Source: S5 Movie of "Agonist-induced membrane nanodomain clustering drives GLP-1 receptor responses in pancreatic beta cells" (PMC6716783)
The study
The authors ask how the lipid environment of the plasma membrane and the binding of different agonists relate to the behaviour, signalling and internalization of the GLP-1 receptor (GLP-1R), a G protein-coupled receptor that is a drug target in type 2 diabetes. They use several cell lines.

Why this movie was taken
It is the vehicle (no agonist) condition in a set of four single-molecule movies; the other three use different agonists. CHO-K1 cells transiently express SNAP-tagged GLP-1R at low levels, and surface receptors are labelled with the fluorescent dye SNAP-Surface 549. Imaging is by TIRF microscopy, which shows fluorescence at or near the membrane touching the coverslip, at 37 °C, with one image every 30 ms. Light spots on the dark, grainy background are the labelled receptor signal. Blue marks and lines are computer-drawn individual trajectories from automated particle tracking, not fluorescence. Single panel; no clock or scale bar is printed, and the playback time scale is not stated.

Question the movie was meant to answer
How do individual GLP-1 receptors move, if at all, in the plasma membrane without agonist?

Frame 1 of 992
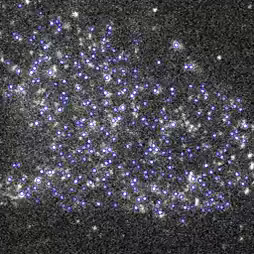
GLP-1R is a seven-helix receptor that sits in the plasma membrane and, when agonist binds, mainly drives Gs and cAMP production. In other work, activated receptors also engage β-arrestins and are internalized. Without agonist, a receptor should be free to diffuse in the bilayer, slowed by lipid nanodomains, the cortical actin meshwork, clathrin-coated structures or partner proteins. This vehicle condition probes that resting mobility, the baseline for the agonist movies.

The CHO-K1 cell now holds its surface receptors scattered as hundreds of separate spots across its adherent membrane, whose footprint stands out against nearly empty glass. The expression is sparse enough for many spots to be followed singly, and tracking marks sit on most of them. The receptors are not gathered into one dominant domain, but their spacing is uneven: some stand alone, while others lie in pairs or in brighter, irregular patches. Those patches could be several receptors held together, receptors in coated pits or shallow endosomes, or chance crowding below the optical resolution. The few bright spots beyond the cell are probably dye stuck to glass. A spot could also hold more than one receptor, and one frame cannot show which are mobile; that needs the trajectories to come.

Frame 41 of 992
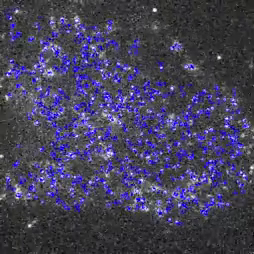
Without agonist, many GLP-1Rs are mobile, wandering through the CHO-K1 membrane rather than sitting anchored. Their marks have grown from single points into short, tangled paths that double back and show no shared direction, while at least two spots on the glass beyond the cell stay fixed, so stage drift does not explain the motion. Such paths fit thermally driven lateral diffusion better than motor transport, and the receptors probably explore small neighbourhoods between collisions and cortical barriers. If every 30 ms image is shown, this took about 1.2 s.

Mobility looks mixed: some paths spread out, while others stay compact, and a few bright patches persist near the cell centre as single spots around them rearrange. Those patches may hold receptors in pits or nanodomains, but localization error also makes a still spot draw a small tangle, and crowding can swap identities between tracks. The denser trajectories reflect accumulated history, not more receptors, and I see no clear internalization.

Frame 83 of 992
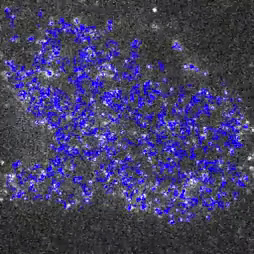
Unliganded GLP-1Rs keep diffusing, and the longer they are followed the more membrane they cover: short tangles have grown into broader, interlocking paths across the CHO-K1 footprint, still without a shared direction. Other paths stay compact, so mixed mobility still fits, although crowded tracks make individual excursions hard to separate. The cell outline barely changes, so receptors are moving within a nearly static membrane.

The bright patch near the cell centre is partly hidden by tracks and somewhat dimmer, but what shows between them is still among the brightest membrane in the footprint. Individual spots there rearrange, so receptors probably exchange through a site that keeps more of them; closer contact with the glass could also brighten it. A patch in the other lobe also persists, with compact tracks, and could be a real trapping site. Just outside the main footprint, two receptor spots also remain confined, perhaps on a thin membrane extension.

Some tracks disappear, and one fixed spot on the glass goes out abruptly while another remains. Dye bleaching or blinking could explain such losses, so they are not evidence of internalization.

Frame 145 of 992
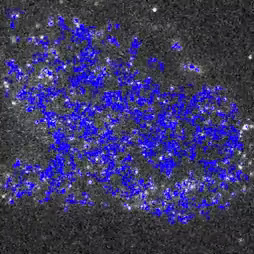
GLP-1R continues to diffuse without agonist, and the paths still following receptors have thickened into broad, overlapping tangles with no common heading. If every image is shown, this adds about 1.9 s. Meanwhile some marks have vanished, especially along the left flank and lower margin, so the thinning there probably reflects bleaching, blinking or lost tracks rather than receptors leaving the surface.

The brighter zone in the lower right lobe endures while its spots keep rearranging and its brightest point shifts. This weakens my reading of that kind of patch as a trapping site: a locally crowded membrane region, with receptors passing through and perhaps pausing briefly, fits better than a rigid cluster, although closer contact with the glass could also brighten it. A receptor-poor strip borders it, but I cannot tell whether a barrier keeps receptors out.

The two spots beyond the upper edge remain confined, so low mobility coexists with roaming receptors. The cell footprint barely changes, and I see no clear internalization.

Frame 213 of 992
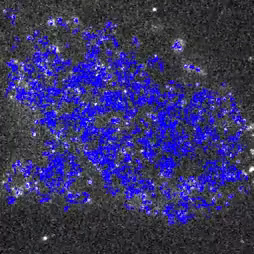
Unliganded GLP-1Rs keep diffusing over about two more seconds, if every image is shown. Surviving paths interlock more densely with no shared direction, and the cell footprint holds.

Receptors still leave small gaps in this network: one near the cell centre stays largely free of tracks throughout, and the receptor-poor strip in the lower right lobe persists. The central gap lies beside the bright patch, and its haze is at least as bright as the footprint average, so its membrane has not lifted off the glass; receptors there are probably present but not followed singly. The strip is dimmer, though still above bare glass, so it may lift slightly, be fenced by the cortex or be sparsely sampled. The bright zone beside the strip has dimmed and loosened, which supports transient crowding over a stable cluster.

A dense tangle in the upper lobe vanishes late, almost between one image and the next, far too abruptly for its receptors to have dispersed, so the track or its dye probably ended. Dye on the glass below the cell blinks on and off, so signal loss alone cannot indicate internalization.

Of the two confined spots I described beyond the upper edge, one carries three tracks in a row, fitting several receptors on a narrow membrane extension.

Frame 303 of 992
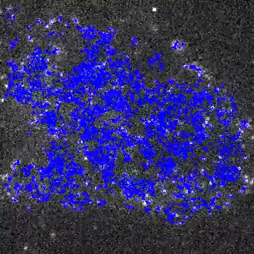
Unliganded GLP-1Rs keep diffusing for another 2.7 s or so, if every image is shown, and their long-followed paths now stand apart as dense clumps with gaps between them. New gaps open in the right half and lower right lobe as older tracks end; bleaching or lost tracks explain this more simply than receptors withdrawing.

One tangle beside the receptor-poor strip fills in while keeping nearly the same width and place. A receptor that revisits a small neighbourhood would do this, so a corral in the actin cortex or a lipid domain is possible, though overlapping tracks could mimic it.

Single receptor spots now appear inside that strip, which weakens my idea that it is lifted or fenced off; sparse sampling is more likely. Beyond the upper edge, receptors line up in a curve leading back toward the cell, supporting a thin membrane margin there. The footprint holds, and I see no clear internalization.

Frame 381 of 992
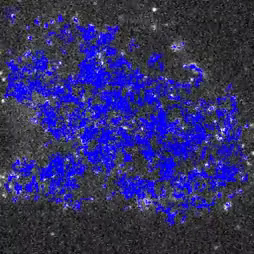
Unliganded GLP-1Rs keep wandering without a common heading for another 2.3 s or so, if every image is shown, while the cell footprint holds.

On the curved margin beyond the upper edge, a receptor path lengthens and bends along the arc toward the cell body. Receptors there probably diffuse along a narrow strip of membrane that constrains them sideways, although several short tracks joined end to end could look similar.

In the right half, a gap that had been nearly free of tracks is partly filled by receptors, so it was probably undersampled rather than fenced off. Near the right edge, a bright knot of receptors appears only late, consistent with brief crowding.

The compact tangle beside the receptor-poor strip stays in place, keeping local confinement possible. Meanwhile, gaps widen along the lower margin and upper right. Above the arc, the confined patch still shines after losing much of its track, showing that a lost track need not mean a lost receptor. I see no clear internalization.

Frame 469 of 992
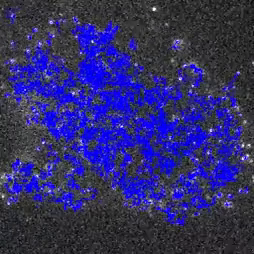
Unliganded GLP-1Rs keep diffusing for another 2.6 s or so, if every image is shown, and the cell footprint holds. The bright knot near the right edge flickers, loosens and is gone by the end, so its receptors probably crowded there for a second or two and then separated, although bleaching could contribute.

At the upper right margin, a receptor path lengthens outward in a nearly straight diagonal, with a spot at its tip. Receptors there probably diffuse along a thin protrusion, whose width would make random motion look directed.

The curved margin beyond the upper edge now carries receptors down both sides, so I would revise my narrow strip to the rim of a small rounded membrane lobe. A small tangle near the upper lobe fills in without spreading, again fitting local confinement, while a neighbouring one vanishes abruptly late, as a lost track would. A block of paths in the lower left lobe also goes in a single step near the middle of the interval, too fast for receptors to disperse, so one or a few tracks ended there too. I see no clear internalization.

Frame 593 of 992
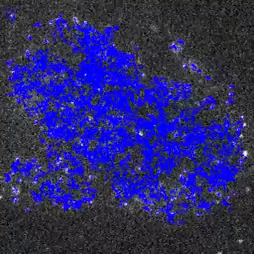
Unliganded GLP-1Rs keep diffusing without a common heading for another 3.7 s or so, if every image is shown, while the main footprint holds. New paths build up at the top of the upper lobe, and others end at the upper right.

Near the cell centre, a receptor spot emerges faintly, brightens and then stays in place for roughly two seconds while its neighbours rearrange. One immobile receptor, several held in a pit, nanodomain or near-membrane vesicle, or dye stuck to the glass under the cell could do this; I see no clear internalization. Bright spots also linger at the right edge without tracks, so tracking misses some signal.

Beyond the upper edge, the inner side of the supposed rounded lobe loses its tracks, and receptors remain along one slanting line, so a narrow margin again fits at least as well as a lobe. The long-lasting spot on the glass, steady until now, goes out within about a fifth of a second, as bleaching would produce, and the confined tangle beside the upper lobe also vanishes.

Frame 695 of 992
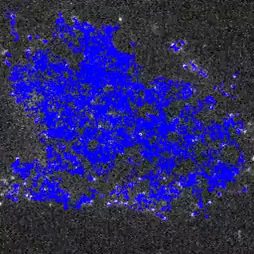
Unliganded GLP-1Rs keep diffusing for another 3 s or so, if every image is shown, with no common heading across the main footprint. Right at the start, blocks of paths in the right half and lower centre vanish in one step, about 4% of the traced area; a few tracks ended there, since receptors could not leave so fast. Tangles at the lower tip of the right lobe later disappear within about half a second, and receptors still line the lower edge as a slanting row, so membrane remains there.

Beyond the upper lobe, a compact path lengthens into a thin, nearly straight line and then meets a neighbouring short path end to end. A receptor may be diffusing along a narrow protrusion, but part of the line is evidently two tracks joined.

The spot near the cell centre holds its place throughout, as still as dye on the glass. Late on, a trajectory is drawn across it, so its smaller appearance does not show dimming. Retention in a pit, nanodomain or near-membrane vesicle, one immobile receptor, or dye stuck beneath the cell would all look like this, and none is evidence of internalization. Signal along the right edge also persists without tracks.

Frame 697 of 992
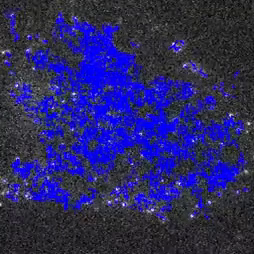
The GLP-1Rs can hardly have rearranged in this interval, which spans only about 60 ms if every image is shown. Yet a wide swath of trajectories over the cell's left flank disappears in a single step, while paths elsewhere stay almost unchanged. Diffusion, endocytosis or membrane lifting would not clear so large an area at once, so one or a few long tracks probably ended, through bleaching, blinking or failed linking.

The membrane beneath still holds receptors: separate spots, some previously hidden under the lines, shine in the cleared area, and its haze remains brighter than bare glass.

This qualifies my earlier reading of the dense tangles as the overlapping paths of many receptors, since a few tracks can evidently cover much of a flank. Either some unliganded receptors roam very widely, or the tracker passed from one receptor to another in the crowd; the picture cannot separate these. The retained spot near the cell centre is still in place.

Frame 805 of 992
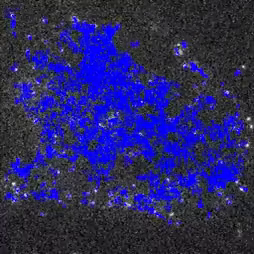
Unliganded GLP-1Rs keep diffusing for another 3.2 s or so, if every image is shown, with no common heading and an unchanged main footprint. Partway through, much of the trajectory mat over the lower left lobe disappears in a single step. As with the left flank, that is too abrupt for receptors to have dispersed; separate spots still shine in the cleared area and begin short new paths, so the membrane there still carries receptors.

Just left of the cell centre, a small rounded gap stays almost free of tracks while receptors roam densely around it. A local obstacle, such as a cortical structure or lifted membrane, could exclude them, but earlier gaps filled later, so chance remains possible.

Beyond the upper edge, the slanting path fills in without widening, which supports diffusion along a narrow membrane strip. Receptors also extend the slanting row at the lower edge outward. The retained central spot remains, and I see no clear internalization.

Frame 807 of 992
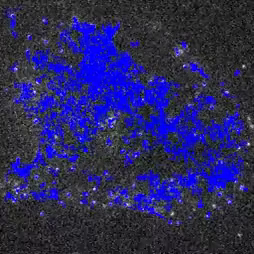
The GLP-1Rs have only about 60 ms to move, if every image is shown, so their real distribution can hardly have changed. Even so, the trajectory mat across the cell centre and the membrane just below it vanishes at once, while paths in the upper lobe and right half stay almost the same. This repeats what happened on the left flank: one or a few very long tracks probably ended through bleaching, blinking or failed linking. Internalization or membrane lifting could not plausibly clear so much this fast.

Beneath the lost mat, receptors remain as scattered spots with short, compact paths, and the retained central spot is still in place. Those few receptors show how strongly accumulated history had exaggerated local density.

The rounded gap I suspected of excluding receptors loses most of the tracks that outlined it, so I would withdraw the obstacle reading: a wandering or mislinked track could have left it by chance.

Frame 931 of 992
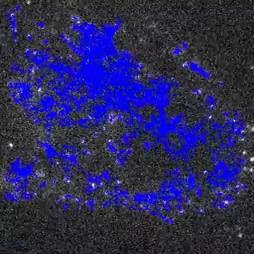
Unliganded GLP-1Rs keep diffusing without a common heading for another 3.7 s or so, if every image is shown, and the main footprint holds. Where the central mat was lost, receptors still move: toward the lower margin, their small separate paths grow and join into a larger tangle. Late on, within about 0.6 s, many older paths left of the cell centre disappear, but receptor spots remain there, so ended tracks again explain the gap better than receptor loss.

The retained central spot fades within about the first second without moving, most simply by bleaching. A hazy patch at a separate site, toward the upper lobe, is now uncovered and holds its place while the spots inside it shift and brighten or dim. It sits where a bright patch stood in the first seconds and is again among the brightest membrane. Receptors probably exchange through a lasting site there, although pits, near-membrane vesicles or closer contact with the glass could also make it.

Between the left lobes, a bright untracked spot enters from the edge of the field and wanders. Beyond the upper edge, the slanting path fills into a solid but still elongated bar, consistent with receptors repeatedly crossing a narrow membrane strip. I see no clear internalization.

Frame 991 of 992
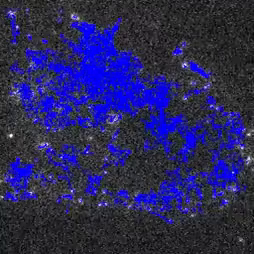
Unliganded GLP-1Rs remain mobile to the end, with new paths taking no common heading over this last 1.8 s or so, if every image is shown. In the thinned area below the cell centre, receptors extend a path from a small tangle toward the hazy patch, while an older dense path to the left ends within about 0.3 s. The hazy patch keeps its place as short tracks curl inside it, so loose local retention still fits.

Beyond the upper edge, receptors lengthen a path crossways to the solid bar, on its cell-facing side. A broader thin membrane lobe therefore becomes plausible again, though separate narrow extensions could also explain it.

Between the left lobes, the bright untracked spot jitters back and forth, shifts toward the upper lobe for about a second and then turns partly back. It holds no sustained direction, so a diffusing receptor cluster or near-membrane vesicle fits better than motor transport. Haze there exceeds bare glass, so this region is probably adherent membrane with few resolved receptors rather than a notch in the cell.

Overall, this baseline shows roaming and locally retained receptors together. The main footprint holds, and I see no clear internalization, although roughly 30 s without direct uptake evidence cannot exclude it.

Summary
Without agonist, GLP-1R sits in the CHO-K1 plasma membrane and many receptors diffuse sideways through it, driven by thermal motion and probably slowed by membrane domains, cortical actin or coated pits. Times assume every 30 ms image is shown. At the start, hundreds of receptor spots were scattered unevenly over the adherent membrane. By about 1.2 s many had drawn tangled paths without a common heading, and by 6 to 14 s these interlocked across most of the footprint. Some bright crowds of receptors formed and loosened within seconds, while some receptors stayed confined. One patch near the cell centre was bright in the first seconds and again from about 24 s to the end. At a separate central site, one spot stayed fixed from about 16 to 25 s and then faded.

Blocks of trajectories vanished in single steps, near 13, 18, 21, 23, 24 and 28 s, while receptor spots remained beneath. Those losses were ended tracks; similar steps occur in the exendin-4 movie, so they are not peculiar to resting receptors. Fluorescence fell over about the first 18 s, probably largely through bleaching. The main footprint held for about 30 s, with no clear internalization.

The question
Unliganded GLP-1Rs do move: many roam laterally without shared direction, while others stay confined or are retained. Frames 1 to 41 show this best, as points become tangled paths while spots on the glass stay fixed; frames 83 to 213 show paths spreading, and frames 695 to 991 show mobility persisting to the end. Local retention appears in the bright patch (frames 1 to 83 and 807 to 991), and perhaps in the fixed spot (frames 593 to 807). Another GPCR, the mu opioid receptor, also shows mobile and immobile states without agonist (PMC6514008).

The movie answers partly. It shows mixed mobility, but gives no diffusion coefficients or mobile fraction. Crowding, possible identity swaps and accumulated paths make later tangles unreliable for judging range. One cell without the agonist movies cannot show whether agonist changes this behaviour.

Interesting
1. Receptors shift inside a hazy patch near the cell centre that is among the brightest membrane both at the start and in the last 6 s; tracks hide most of it in between. A long-lived coated plaque, nanodomain, near-membrane vesicles or closer glass contact could explain this. The shared site is fairly sure, its cause unknown. Two-colour TIRF with clathrin or caveolin and a membrane dye, plus cholesterol depletion, would test it. The fixed spot at the other central site could even be dye on the glass.

2. Receptors trace narrow paths beyond the upper edge and a slanting line along the lower margin (frames 805 and 991). Thin protrusions or a membrane rim may channel their diffusion. I am moderately sure, since joined tracks could mimic it. A membrane or actin marker and measured diffusion along and across the strip would tell.

3. From about 26 s, a bright untracked spot enters from the field edge and wanders between the left lobes, turning back and forth without sustained direction. It could be a receptor cluster, a near-membrane vesicle or loose debris. Confidence is low, as it is a single event. Endosome markers, a surface-quenchable dye and nocodazole would separate these.

